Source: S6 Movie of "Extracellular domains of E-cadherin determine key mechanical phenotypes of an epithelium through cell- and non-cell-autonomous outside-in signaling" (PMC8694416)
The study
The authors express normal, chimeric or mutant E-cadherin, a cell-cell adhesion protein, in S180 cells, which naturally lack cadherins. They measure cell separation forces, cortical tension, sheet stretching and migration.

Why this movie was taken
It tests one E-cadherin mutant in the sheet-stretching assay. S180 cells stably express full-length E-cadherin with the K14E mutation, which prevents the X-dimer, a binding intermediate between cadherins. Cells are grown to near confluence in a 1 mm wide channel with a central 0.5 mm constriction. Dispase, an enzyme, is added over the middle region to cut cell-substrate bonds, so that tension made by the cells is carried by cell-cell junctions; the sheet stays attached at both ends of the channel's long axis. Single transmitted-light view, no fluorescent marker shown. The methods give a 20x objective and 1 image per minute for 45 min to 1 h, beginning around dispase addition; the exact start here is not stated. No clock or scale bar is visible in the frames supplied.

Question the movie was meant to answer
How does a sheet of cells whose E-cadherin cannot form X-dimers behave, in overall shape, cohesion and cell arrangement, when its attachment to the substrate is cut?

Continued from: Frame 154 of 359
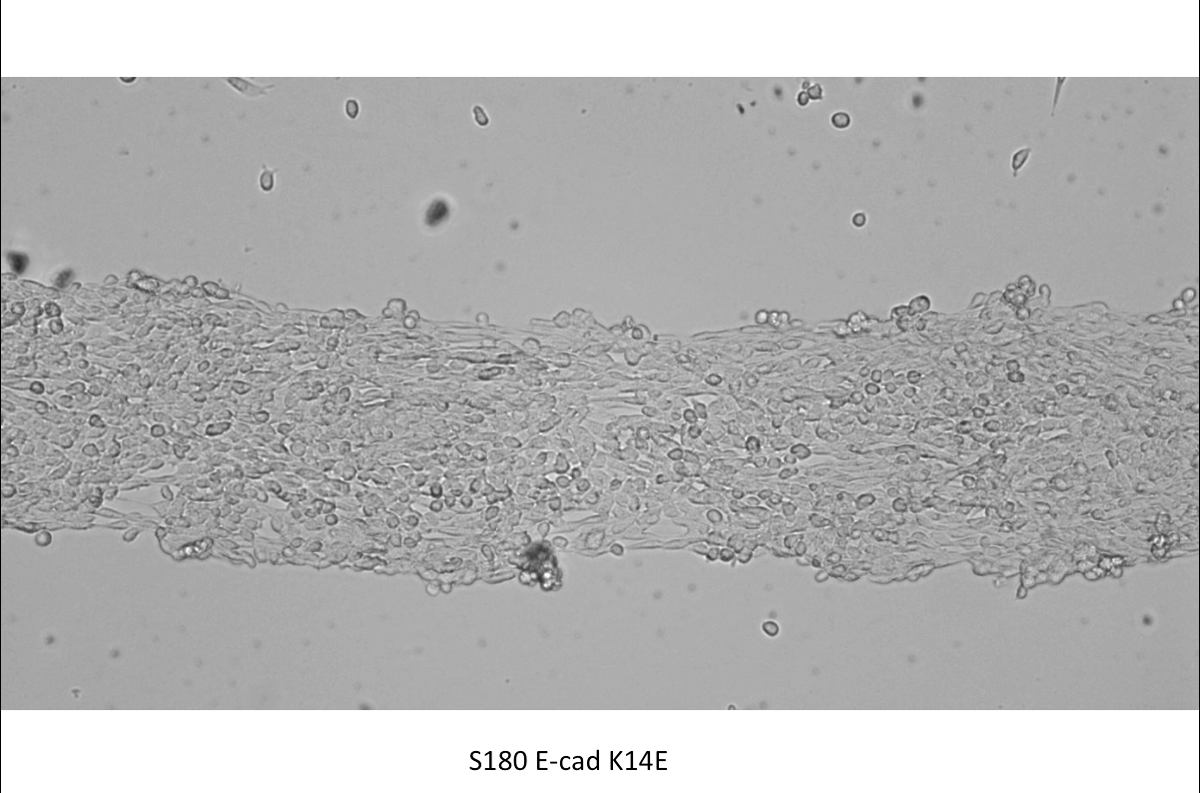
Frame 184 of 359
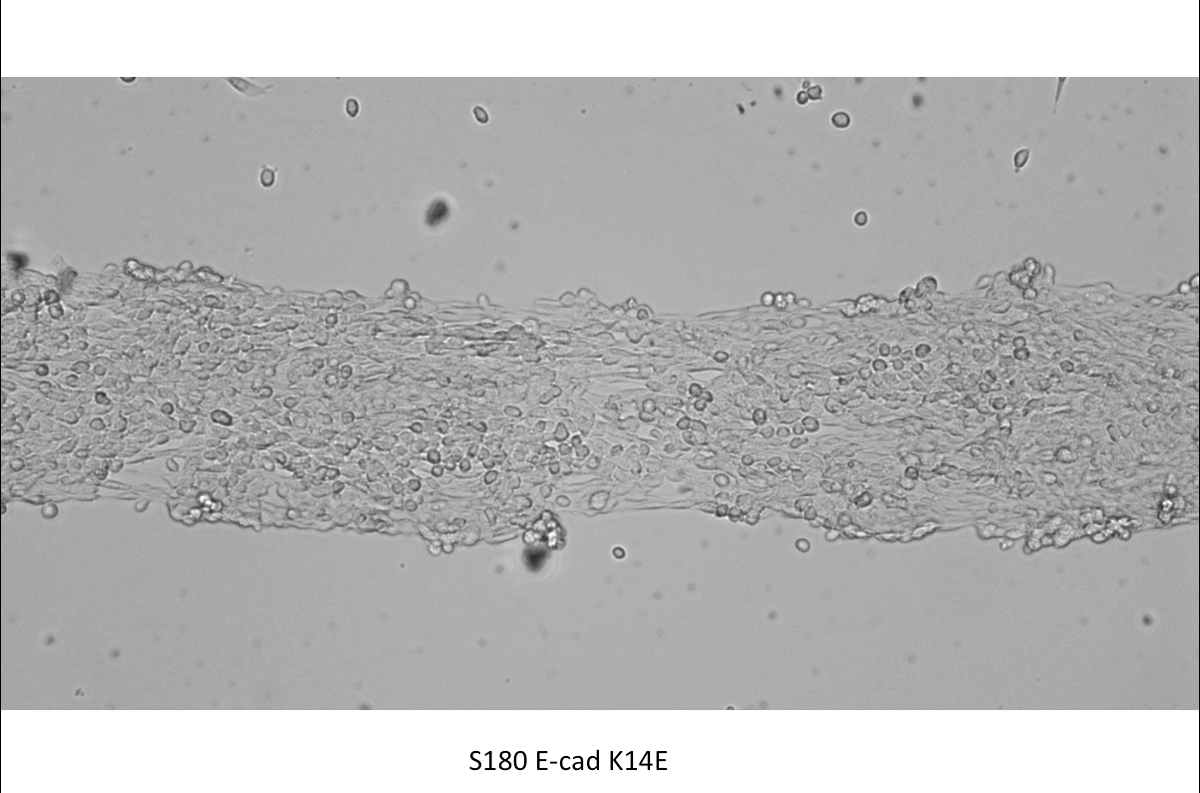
With lateral matrix anchorage now mostly gone, the sheet behaves as a suspended band, and tension between its held ends probably continues to recentre it. Over two discrete steps the late-releasing margin moves inward while the opposite one swings further outward, carrying the interior with it. Isolated cells outside mostly stay put, so the sheet really slides over its substrate. Net narrowing is 6-9%, slower per step than before, perhaps because shortened cells meet growing resistance from crowding. Cells on either side of the neck also part by about 3% along the channel, so the held ends already stretch the neck a little.

K14E junctions again transmit this motion without a tear, and recognisable groups of round cells keep their order, so neighbour exchange still need not be invoked. One marginal cell stays fixed as the edge passes it, losing its contact with the sheet; another outlying cell moves toward the margin, through an unseen tether or fluid flow. The large marginal clump at the neck is carried inward still attached.

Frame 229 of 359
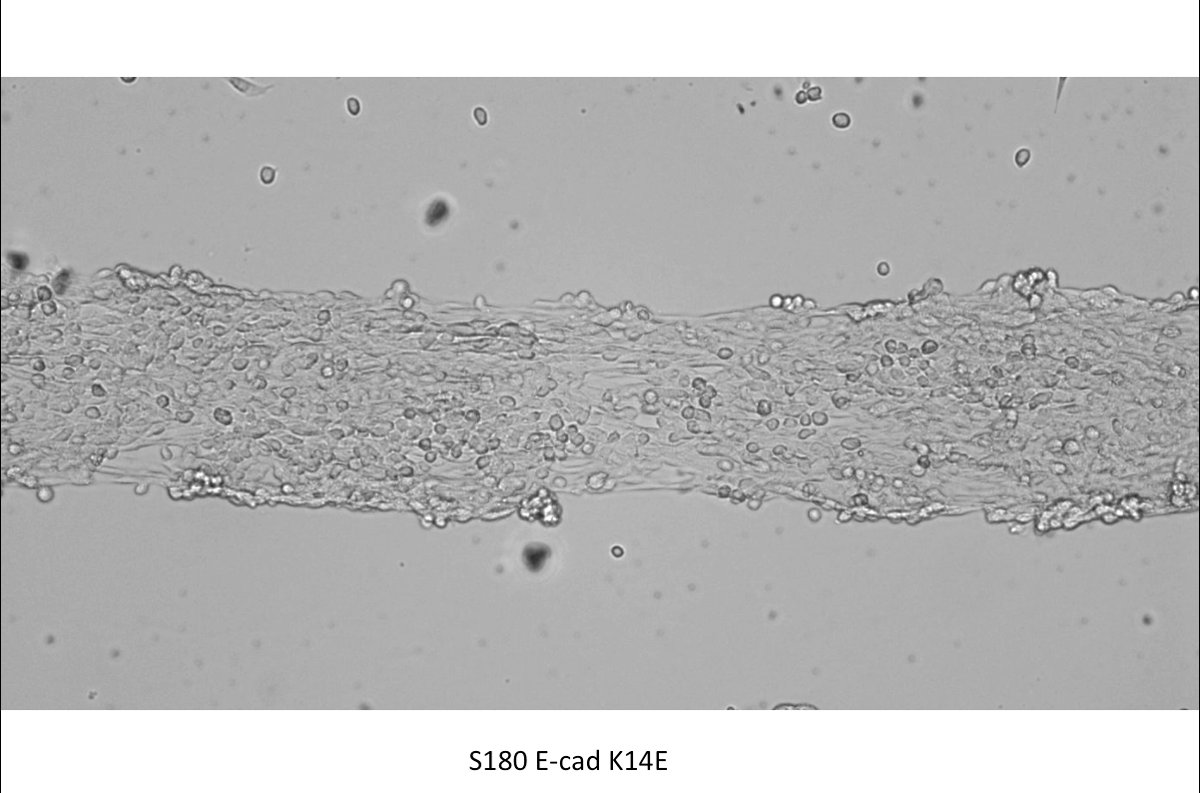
The suspended sheet keeps stretching along the channel as it narrows. Cells on one side of the neck shift slightly toward one end and those on the other side toward the opposite end, lengthening the neck by roughly 4% and the whole view by about 1.5%, while isolated cells outside mostly stay put. The still-adherent ends, or contractile cells nearer them, probably pull on the neck, which thins sideways as it lengthens.

The late-releasing margin moves inward in three small steps, while the opposite one barely moves, so recentring seems to have ended. Width falls by 7-10%, about 3% per recorded image. That is slower than before but steady across the steps, so contraction is meeting more resistance without yet showing a balance point.

K14E junctions carry this load without a visible tear. Recognisable clusters of round cells keep their order, so cell elongation, more than neighbour exchange, can explain the small stretch, though the crowded interior cannot be followed. One outlying cell has again moved close to the margin, by tether or flow.

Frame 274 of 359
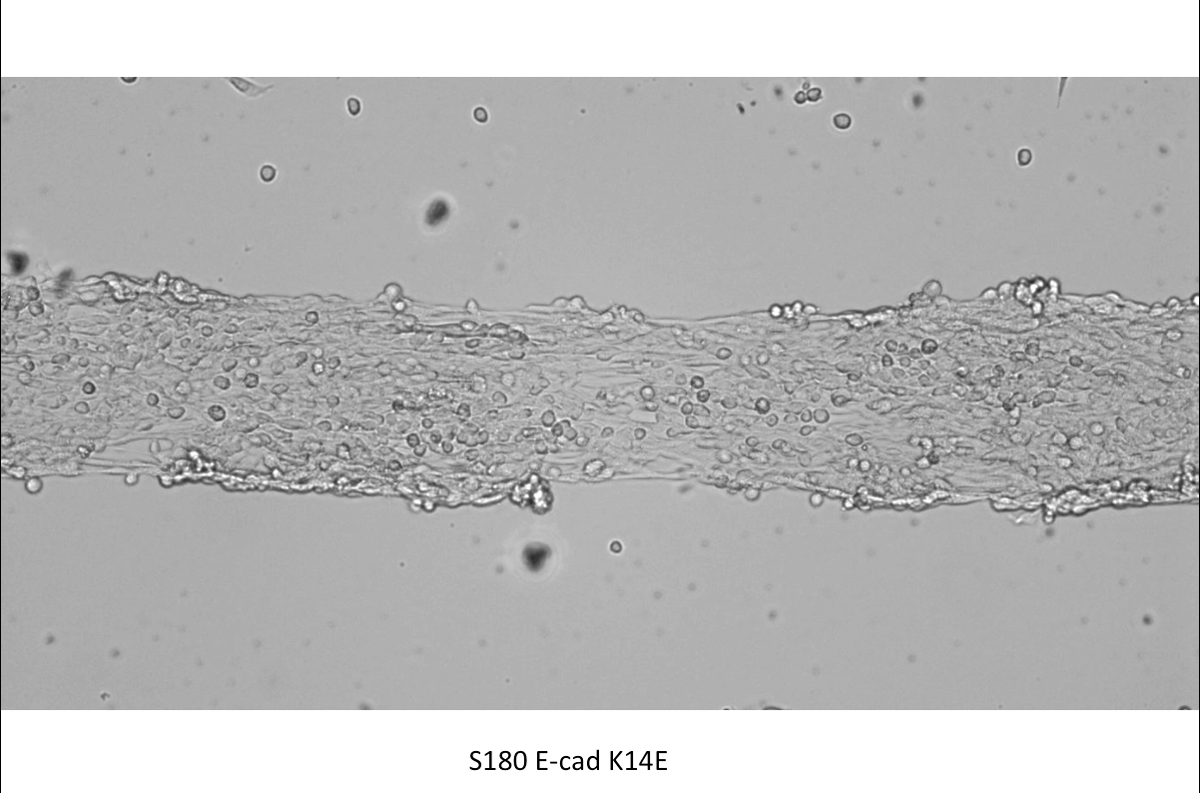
The suspended sheet is still contracting sideways, but now both margins draw inward, so the movement is true narrowing with little of the earlier recentring. Width falls by about 8% along the whole view, the neck included, at almost the same pace as before. The late-releasing margin still moves more.

Cells also keep moving apart along the channel, by about 3% across the neck. Most of this comes from cells on one side shifting toward their end, with cells at the neck following about half as far, while cells just beyond the neck stay nearly fixed, so end pull is probably unequal.

Along the late-releasing margin, a clump tips inward onto the sheet during the first step, and the border looks thicker. The free edge is probably curling or piling up, which could exaggerate narrowing in this projection. K14E junctions hold without a visible tear, and trackable groups of round cells keep their order, so neighbour exchange remains undemonstrated. The outlying cell noted near the margin is no longer there; it may have joined the sheet or drifted away.

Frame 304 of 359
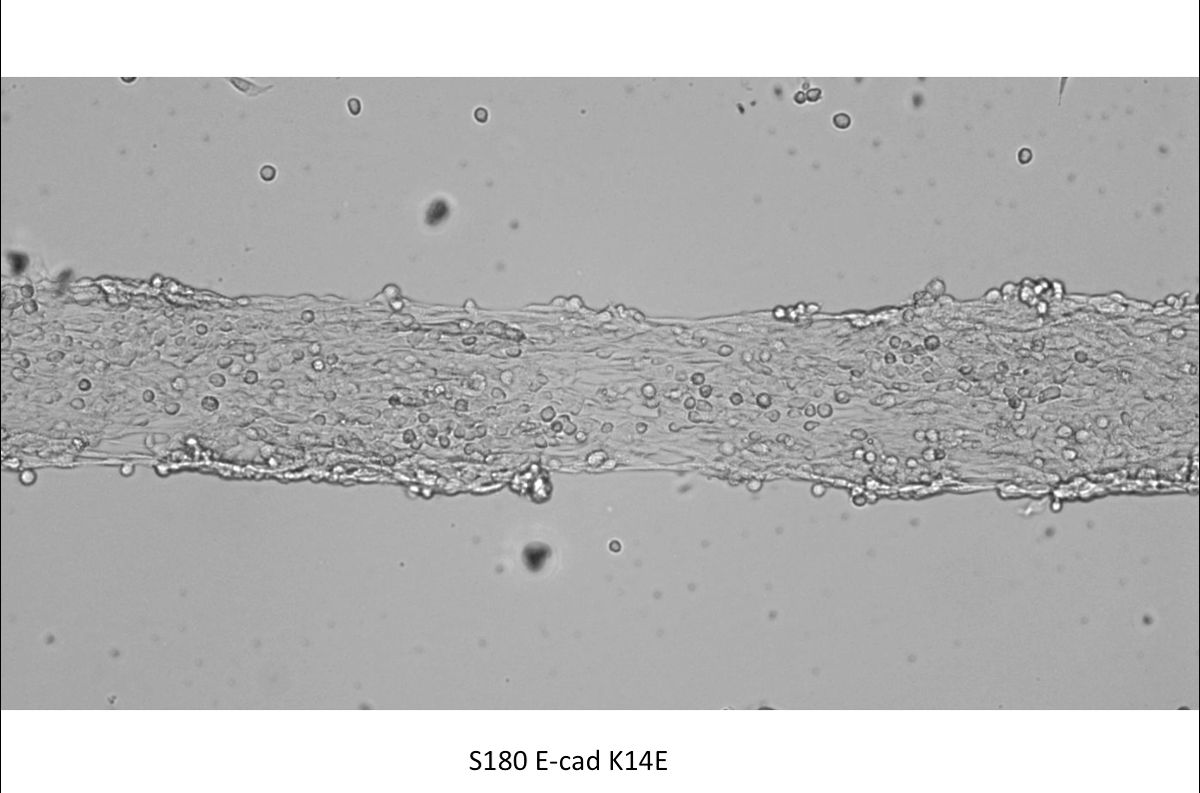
The suspended sheet keeps contracting across its width, and narrowing now clearly outpaces stretching. Over two small steps its width falls by roughly 4-6%, least at the neck, almost entirely because the late-releasing margin moves inward while the opposite one stays nearly still. Allowing for the shorter interval, that is about the same pace as before, so the sheet is not yet clearly near balance.

Cells still drift toward both held ends, but separate along the channel by only about 1-2%. Lengthening alone therefore cannot account for the narrowing. The cell layer is probably thickening, or the dense border is rolling and piling cells up, which this projection cannot separate.

K14E junctions carry the load without a visible tear, and marginal clumps ride inward still attached. Trackable round cells keep their relative order, so I see no neighbour exchange, although these cells may sit on top of the layer and report poorly on the spindle cells beneath.

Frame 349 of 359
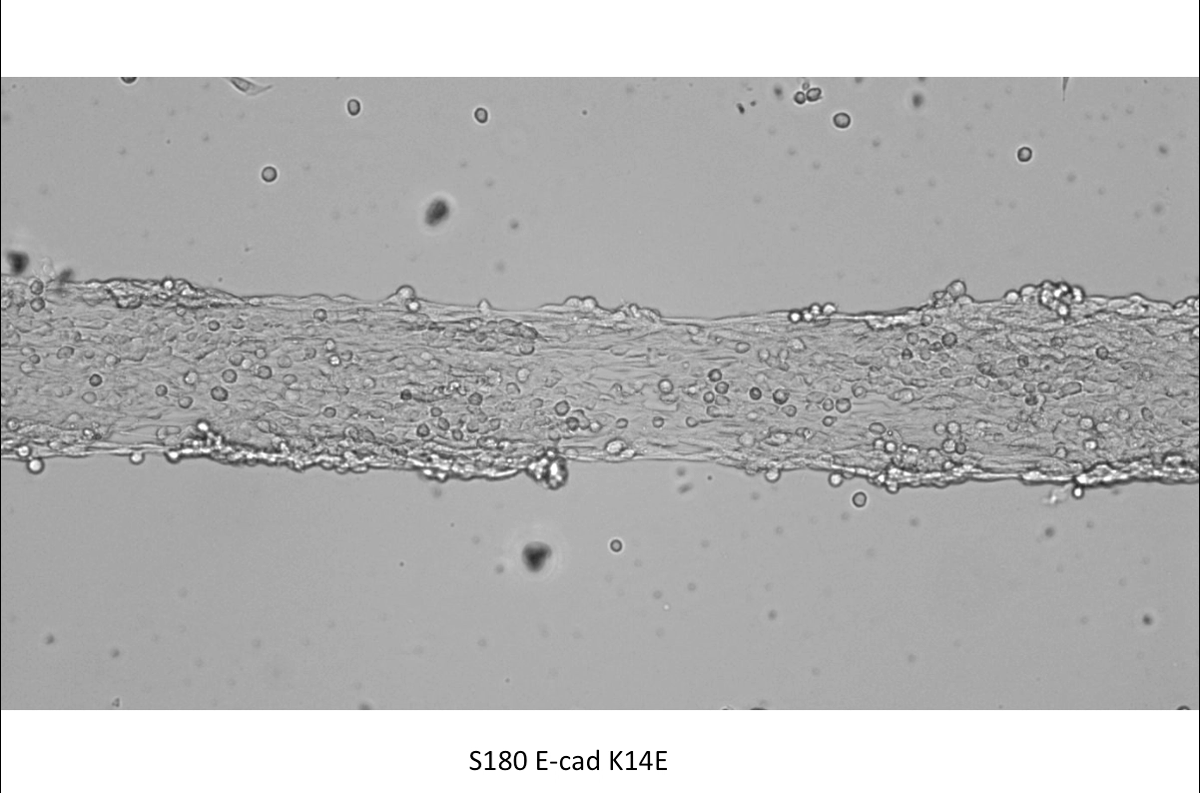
The suspended sheet keeps narrowing, but now its whole length also slides toward one end of the channel. Over three small steps its width falls by roughly 5-7%, slightly slower per step than before, again mainly because the late-releasing margin moves inward. Cells on both sides of the neck now shift the same way, most clearly in the last step, while isolated cells outside stay put. The drift toward both held ends has therefore given way to a net pull toward one. Either that end contracts more strongly or the other is yielding; medium flow is also possible.

Cells farther along the pull move more, so the sheet still lengthens by about 1%, too little to explain its narrowing without thickening or edge rolling.

K14E junctions transmit this motion without a visible tear, and clusters of round cells keep their order. One round cell at the retreating margin stays fixed as the sheet leaves it, so weakly joined cells can still be lost. Contraction has slowed, but balance is not reached.

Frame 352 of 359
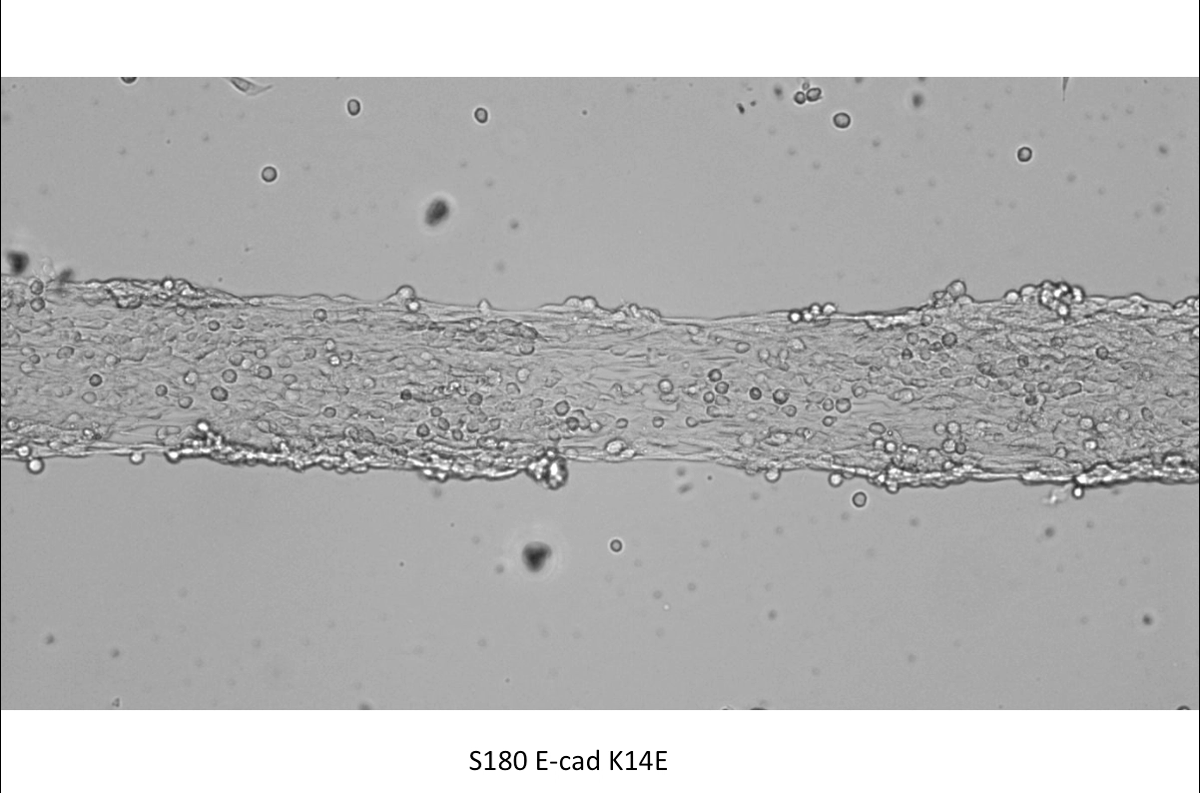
The suspended sheet shows no visible change here: both margins, the round cells within the layer, the marginal clumps and the isolated cells outside all keep their places. Because playback holds each recorded image for about fifteen frames, these frames probably repeat a single image, so the stillness does not mean that actomyosin contraction has come into balance with end tension and crowding, or that the slide toward one end has stopped.

What the sheet's state does show is that K14E junctions still hold it as one continuous narrow band, with most spindle cells lying along the channel, dense borders and no visible tear. Since no new load or movement can be seen, this adds nothing to the question of neighbour exchange, or to whether the narrowing comes from a thickening layer or from a rolling edge.

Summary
S180 cells balance actomyosin pull through integrin contacts with the matrix and, here, E-cadherin K14E junctions. Through about frame 49 the sheet stays spread, with spindle cells in differently oriented patches, but from frames 34 to 49 small openings between cells widen, probably as dispase weakens the first contacts. Between frames 49 and 81 one margin lets go, and by frame 109 both flanks are retracting. The far end's late-holding flank releases by frame 154. Cells shorten, gaps close, and tension between the held ends, which lie outside the view, probably recentres the sheet. By frame 274 it is a band of axially aligned cells with dense borders; by frame 352 its width is about 27-33% of the original within the view. Narrowing slows from over 20% per image at release to about 2%, without clearly reaching balance. From about frame 154 the band also lengthens slightly, by 5-6% over the view, and finally slides toward one end. Each image is held for about fifteen frames, so at one per minute the first notches come at about 5 minutes, the main retraction at about 6, and the movie spans about 24, less than the stated 45 minutes; times are therefore approximate.

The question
Partly answered. Once cut from its substrate, the K14E sheet contracts sideways into a narrow, continuous band without a visible tear (frames 81-352). Openings between cells never exceed about 1% of the sheet. Cohesion is therefore substantial without X-dimers, although some single cells stay behind. Spindle cells turn from patchwork orientation (frame 1) to mostly axial alignment (by frame 109, and further by 352). Trackable round cells largely keep their order, so compaction, cell shape change and thickening or edge rolling explain the narrowing without neighbour exchange. Exchange cannot be excluded, because most spindle cells cannot be followed. In the paper's other movies of this assay, the wild-type E-cadherin sheet also narrows as a continuous band (S3), the 77EEE sheet snaps (S3), and the EE7EE sheet breaks up, with openings reaching about a fifth of its area (S4). K14E thus resembles wild type in cohesion. These are single sheets differing in density and starting time, so a subtler effect of X-dimer loss on speed, strain or rearrangement cannot be judged.

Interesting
1. The sheet loses most of its projected area while lengthening little, and its borders become thick and dense (frames 274, 352). Edge rolling, perhaps from uneven cortical tension between upper and lower surfaces, or multilayering could explain this. The area loss is clear, the cause uncertain. Confocal sections with labelled membranes and myosin, with and without blebbistatin, would separate them.

2. Most isolated cells round up, yet at least one outside the sheet stays spread to frame 352. Its adhesion may resist dispase, through different matrix or integrins. Confidence is moderate for the observation, low for the cause. Staining fibronectin, other matrix proteins and integrins after dispase would test it.

3. A few round marginal cells stay fixed as the sheet leaves them, while others ride along. Low local E-cadherin or strong residual matrix adhesion could explain this; confidence is low. Imaging tagged K14E together with integrin contacts, then comparing lost and retained cells, would distinguish these.

